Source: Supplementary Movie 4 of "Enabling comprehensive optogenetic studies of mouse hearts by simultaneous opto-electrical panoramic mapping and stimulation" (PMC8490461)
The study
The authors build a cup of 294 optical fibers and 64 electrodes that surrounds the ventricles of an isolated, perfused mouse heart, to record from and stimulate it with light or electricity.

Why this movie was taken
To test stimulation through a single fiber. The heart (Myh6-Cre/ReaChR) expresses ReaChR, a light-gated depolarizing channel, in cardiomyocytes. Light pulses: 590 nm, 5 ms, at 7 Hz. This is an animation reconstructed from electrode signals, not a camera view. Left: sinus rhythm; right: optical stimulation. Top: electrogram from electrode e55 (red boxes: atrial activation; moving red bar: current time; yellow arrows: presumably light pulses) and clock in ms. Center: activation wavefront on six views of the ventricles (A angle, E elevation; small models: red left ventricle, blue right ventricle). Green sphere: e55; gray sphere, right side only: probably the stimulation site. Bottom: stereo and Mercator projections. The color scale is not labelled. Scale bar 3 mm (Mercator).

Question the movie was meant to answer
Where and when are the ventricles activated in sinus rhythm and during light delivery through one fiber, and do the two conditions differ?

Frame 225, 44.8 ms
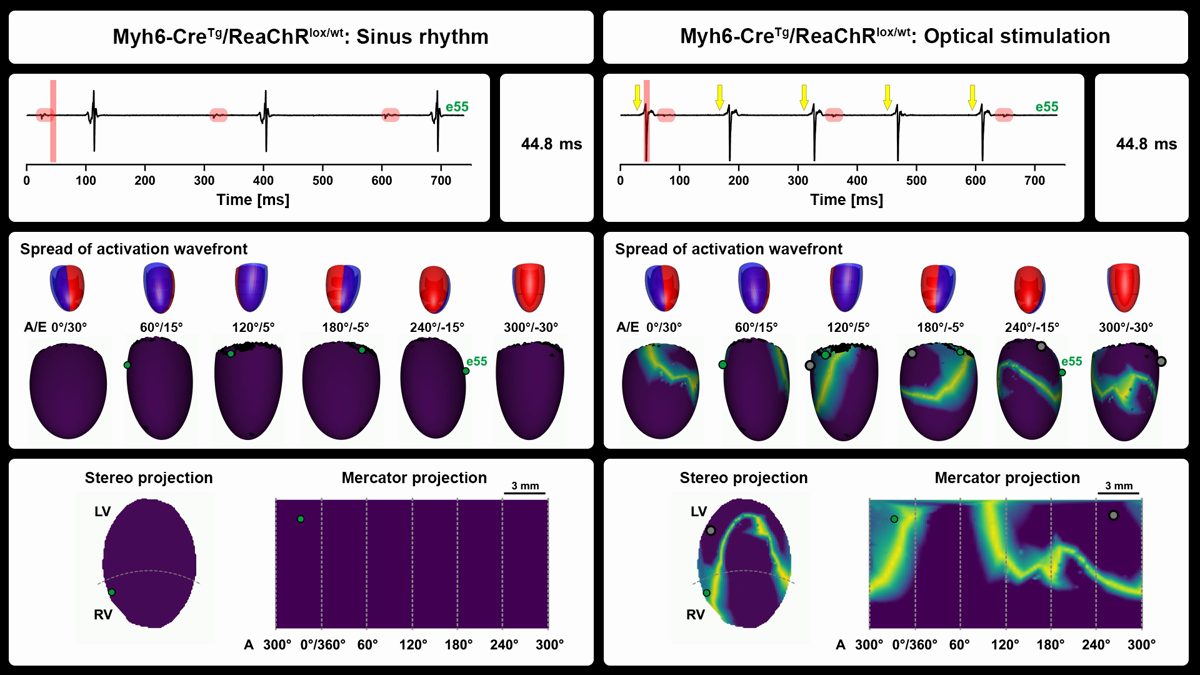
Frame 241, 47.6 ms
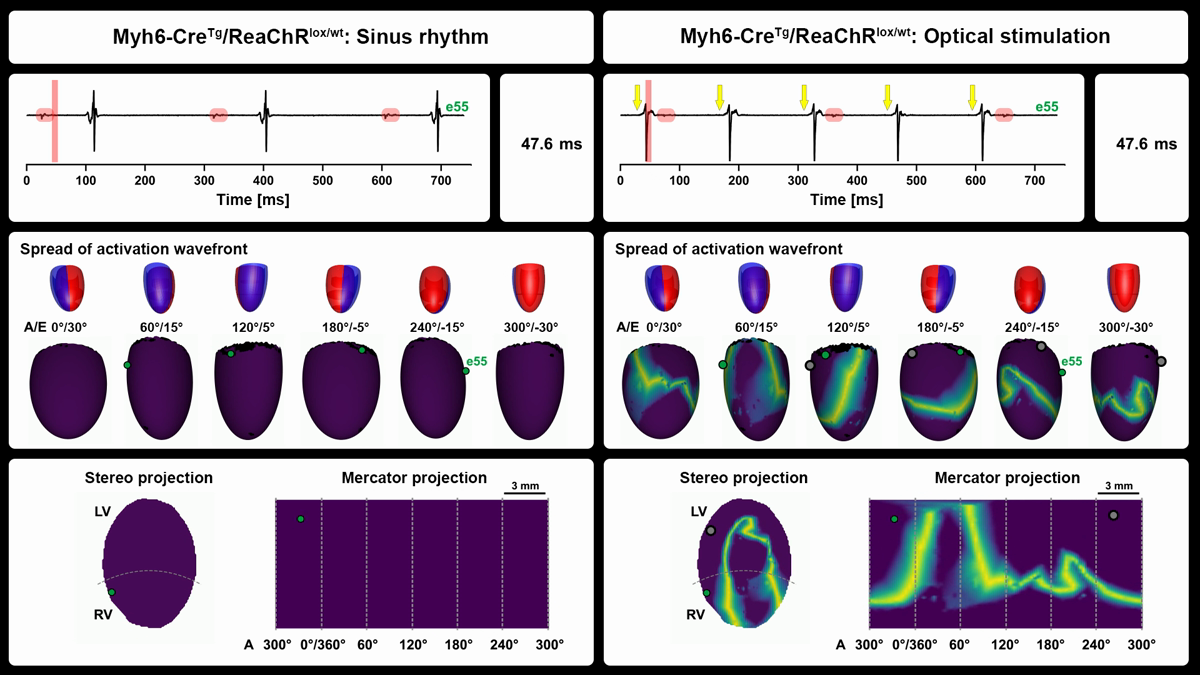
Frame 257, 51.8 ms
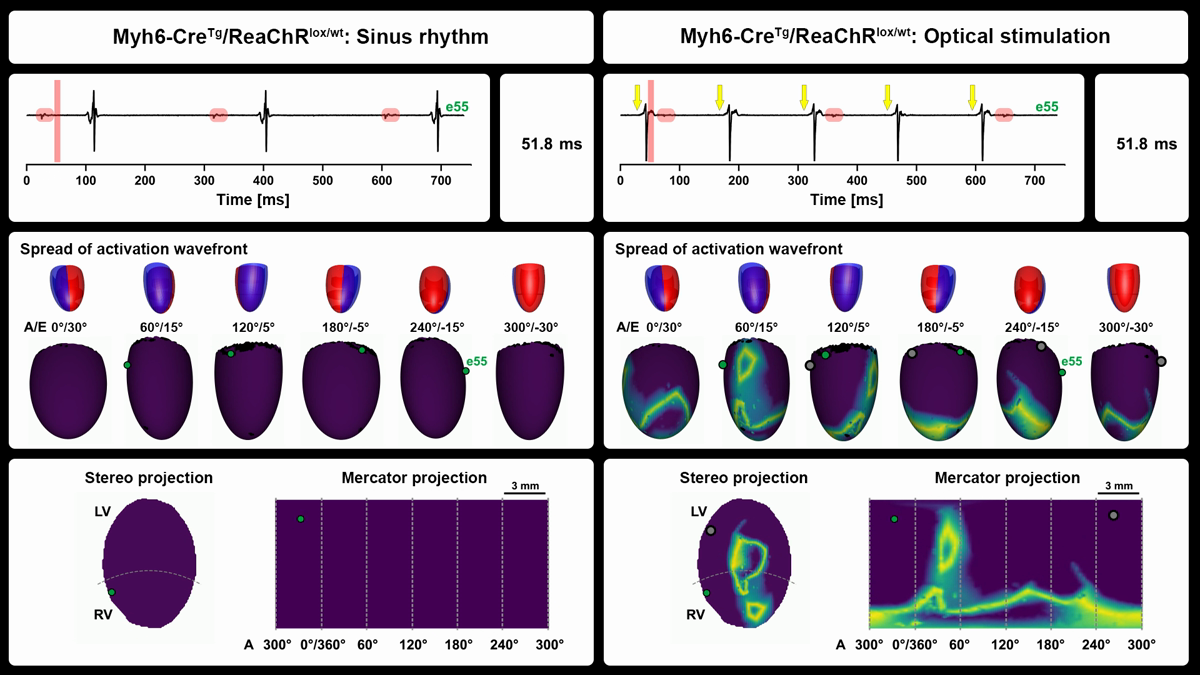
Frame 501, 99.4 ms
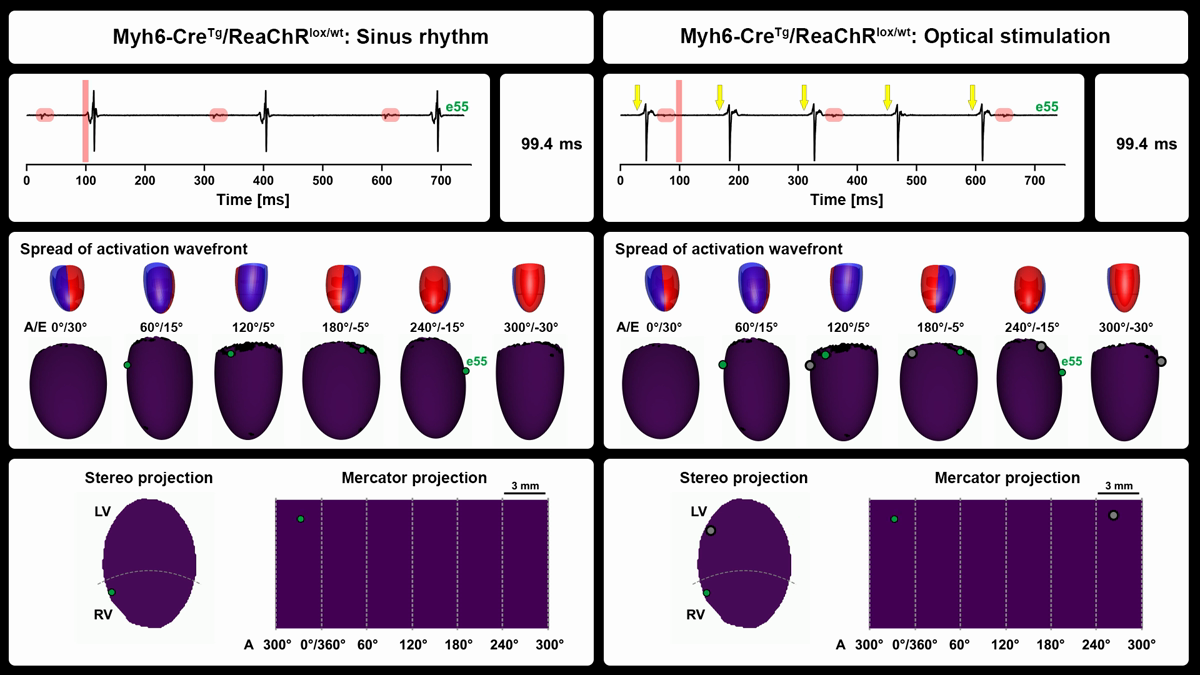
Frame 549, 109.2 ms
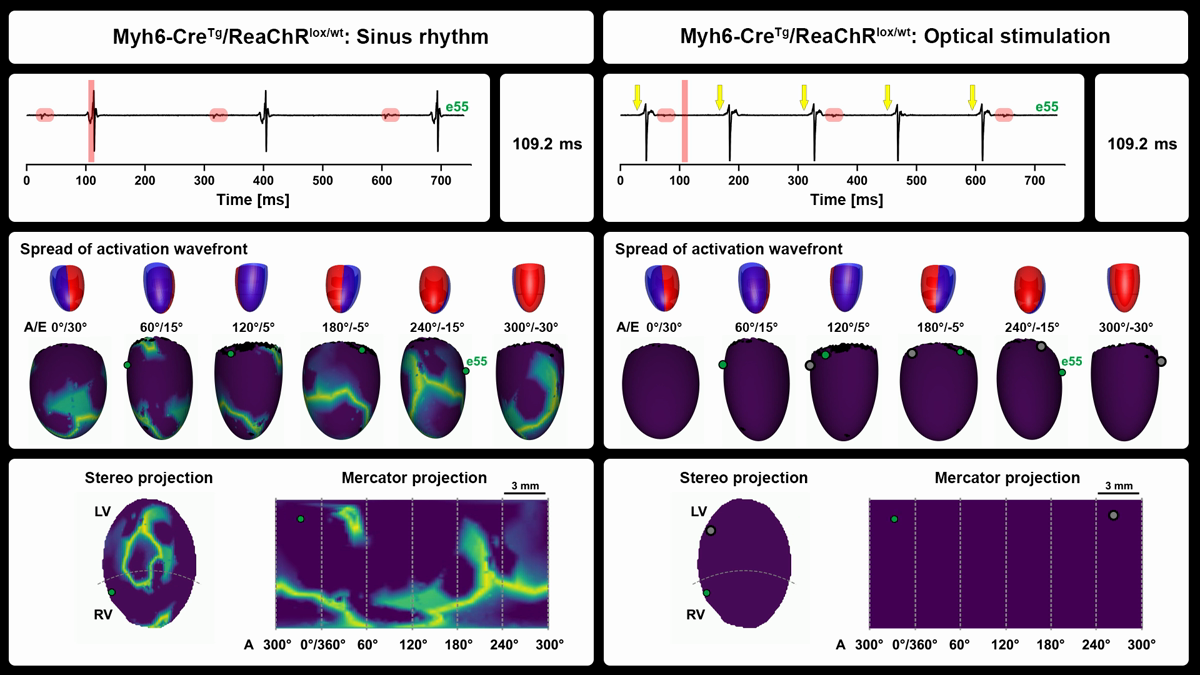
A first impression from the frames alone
The same left ventricular spot may fire late in both rhythms, although waves reach it from different directions. Seen: in the paced beats the apexward front kinks, and one segment lags as a spur near 190-205 degrees at mid-height. In sinus rhythm the last left ventricular pocket is a closing ring near 180 degrees at a similar height. By eye on the Mercator maps, the two lie within about 1-2 mm. The notes treated them separately. Inference: anisotropy alone should change with wave direction, so a shared late site points to locally weak coupling, poorly perfused or thick wall, or one electrode that reads late. Repetition over paced beats cannot separate these, but the match across rhythms narrows the choice.

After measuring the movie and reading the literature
Late heart spots in two rhythms don't coincide
In the one mouse heart shown, the spot that fires late in normal rhythm (3 of 3 beats) lies nearly 2 mm from the one that lags under light pacing, and in 4 of 5 paced beats it is locally early instead, so the movie does not support one shared slow patch of muscle.

The first reader proposed that one patch of the left ventricle fires late both in sinus rhythm and during light pacing, although the wave arrives from different directions. That would favour a fixed local weakness over anisotropy. The test that would settle it, the raw electrograms and coordinates of the nearest electrodes, cannot be run from the movie or the paper. What can be tested is where and when the map says each place fires, in one heart.

I converted the moving wavefront into activation times for three sinus and five paced beats. The sinus island peaks at azimuth 183 degrees, row 81-82, in all three beats. The paced spur peaks at 209-210 degrees, closer to the base (row 64), in four of five beats. They are 1.7 to 1.9 mm apart, as the reader judged by eye, but in those four beats the late areas do not overlap.

Each place behaves differently in the other rhythm. The sinus island is about 5 ms later than its flanks in sinus, but about 3 ms earlier than them in four of five paced beats. The spur is 6-7 ms later than its flanks in those four beats, but 3.4 ms earlier in sinus. Local lateness in this window is negatively related between rhythms (r = -0.63; -0.31 over the whole surface), the opposite of what a fixed slow patch predicts. Published Fig. 5f shows the same geometry.

Paced beat 4 goes against this. There the place of the sinus island fires 3.6 ms later than in the other paced beats and is slightly late (+1.2 ms), and the correlation is +0.11. A few distant sites shift by 6-8 ms and the apex by 1-3 ms, whereas a typical electrode repeats within about 0.3 ms. Times are defined as the steepest downstroke of a unipolar electrogram, and resolution is about 1.2 mm. Some electrodes may record more than one downstroke, with the algorithm changing its choice; or beat 4 may be a real change in activation. Neither was tested, and the cause of each late feature stays open.

An electrode that always reads late is unlikely: the same position is among the earliest in one sinus beat of another heart, electrically and optically.

Apical first activation in sinus rhythm and dependence of conduction on pacing site are known. The passages of the paper that I read do not discuss the pocket or the spur. The reader's premise fails in four of five paced beats, and the argument for locally weak coupling loses its support. What remains is a caution: one-electrode islands in such maps need their raw electrograms before a biological cause is given.

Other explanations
1. One fixed patch of weak coupling, poor perfusion or thick wall, late from any direction: about 7%. For: the sites lie within 2 mm, near the electrical resolution of 1.18 mm; in beat 4 the sinus spot is slightly late (+1.2 ms). Against: opposite signs in 4/5 paced beats, no overlap.
2. One electrode that always reads late: about 3%. Against: locally early in 4/5 paced beats; the place is among the earliest in Movie 1 (one heart, one beat).
3. Real direction-dependent activation (late pocket between Purkinje-fed breakthroughs in sinus; fibre direction or slow crossing in pacing): about 40%. For: lateness changes with rhythm; stable in 3/3 sinus beats; sinus activation starts apically, as in most hearts of PMC7957598. Against: the one-electrode size and the beat-4 jump. Not tested.
4. Beat 4 is a real change, such as fusion with a conducted sinus beat: open, not tested. For: several sites change together. Against fusion (inference): most changed sites read later, not earlier, and base-to-apex spread is kept.
5. Display or compression fault: unlikely; published Fig. 5f shows the same sinus island and paced shoulder.

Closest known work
Nearest: PMC8490461 (source, opened): the same data as LAT maps in Fig. 5f; the passages read do not compare late sites. What is left as new is only a negative check of one heart.
PMC7957598 (opened): optical maps of 10 adult mouse left ventricles, first activation mostly apical, some higher breakthroughs, related to Purkinje connections. Same: apical start in sinus. Differs: no late pockets or paced comparison in the passages read.
PMC11122149 (opened): healthy pig hearts; pacing site changes conduction velocity regionally. Same: conduction depends on wave direction without a scar. Differs: pig, catheter maps.
PMC12160696 (opened): automatic unipolar -dV/dt and manual bipolar annotation place earliest sites differently. Same: steepest-downstroke timing can mislead. Differs: human premature beats.
PMC7708344, PMC8100452, PMC11962970: seen in search only, not opened.

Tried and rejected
First residual map was spoiled by electrode and stimulus markers; masked and redone. A linear electrode projection matched the extrema no better than other rotations (mean 8.1 px) and was replaced by a curved radial fit; electrode names remain inferred. One script failed on syntax. Whole-surface residual correlation is weaker (-0.31), and beat 4 alone gives +0.11. Movie 1's optical panel was cut at the base by my crop; the two tested points lie below the cut. Searches 30, 31, 35 and 36 returned no paper comparing one late spot across rhythms in mouse; four searches do not prove there is none.

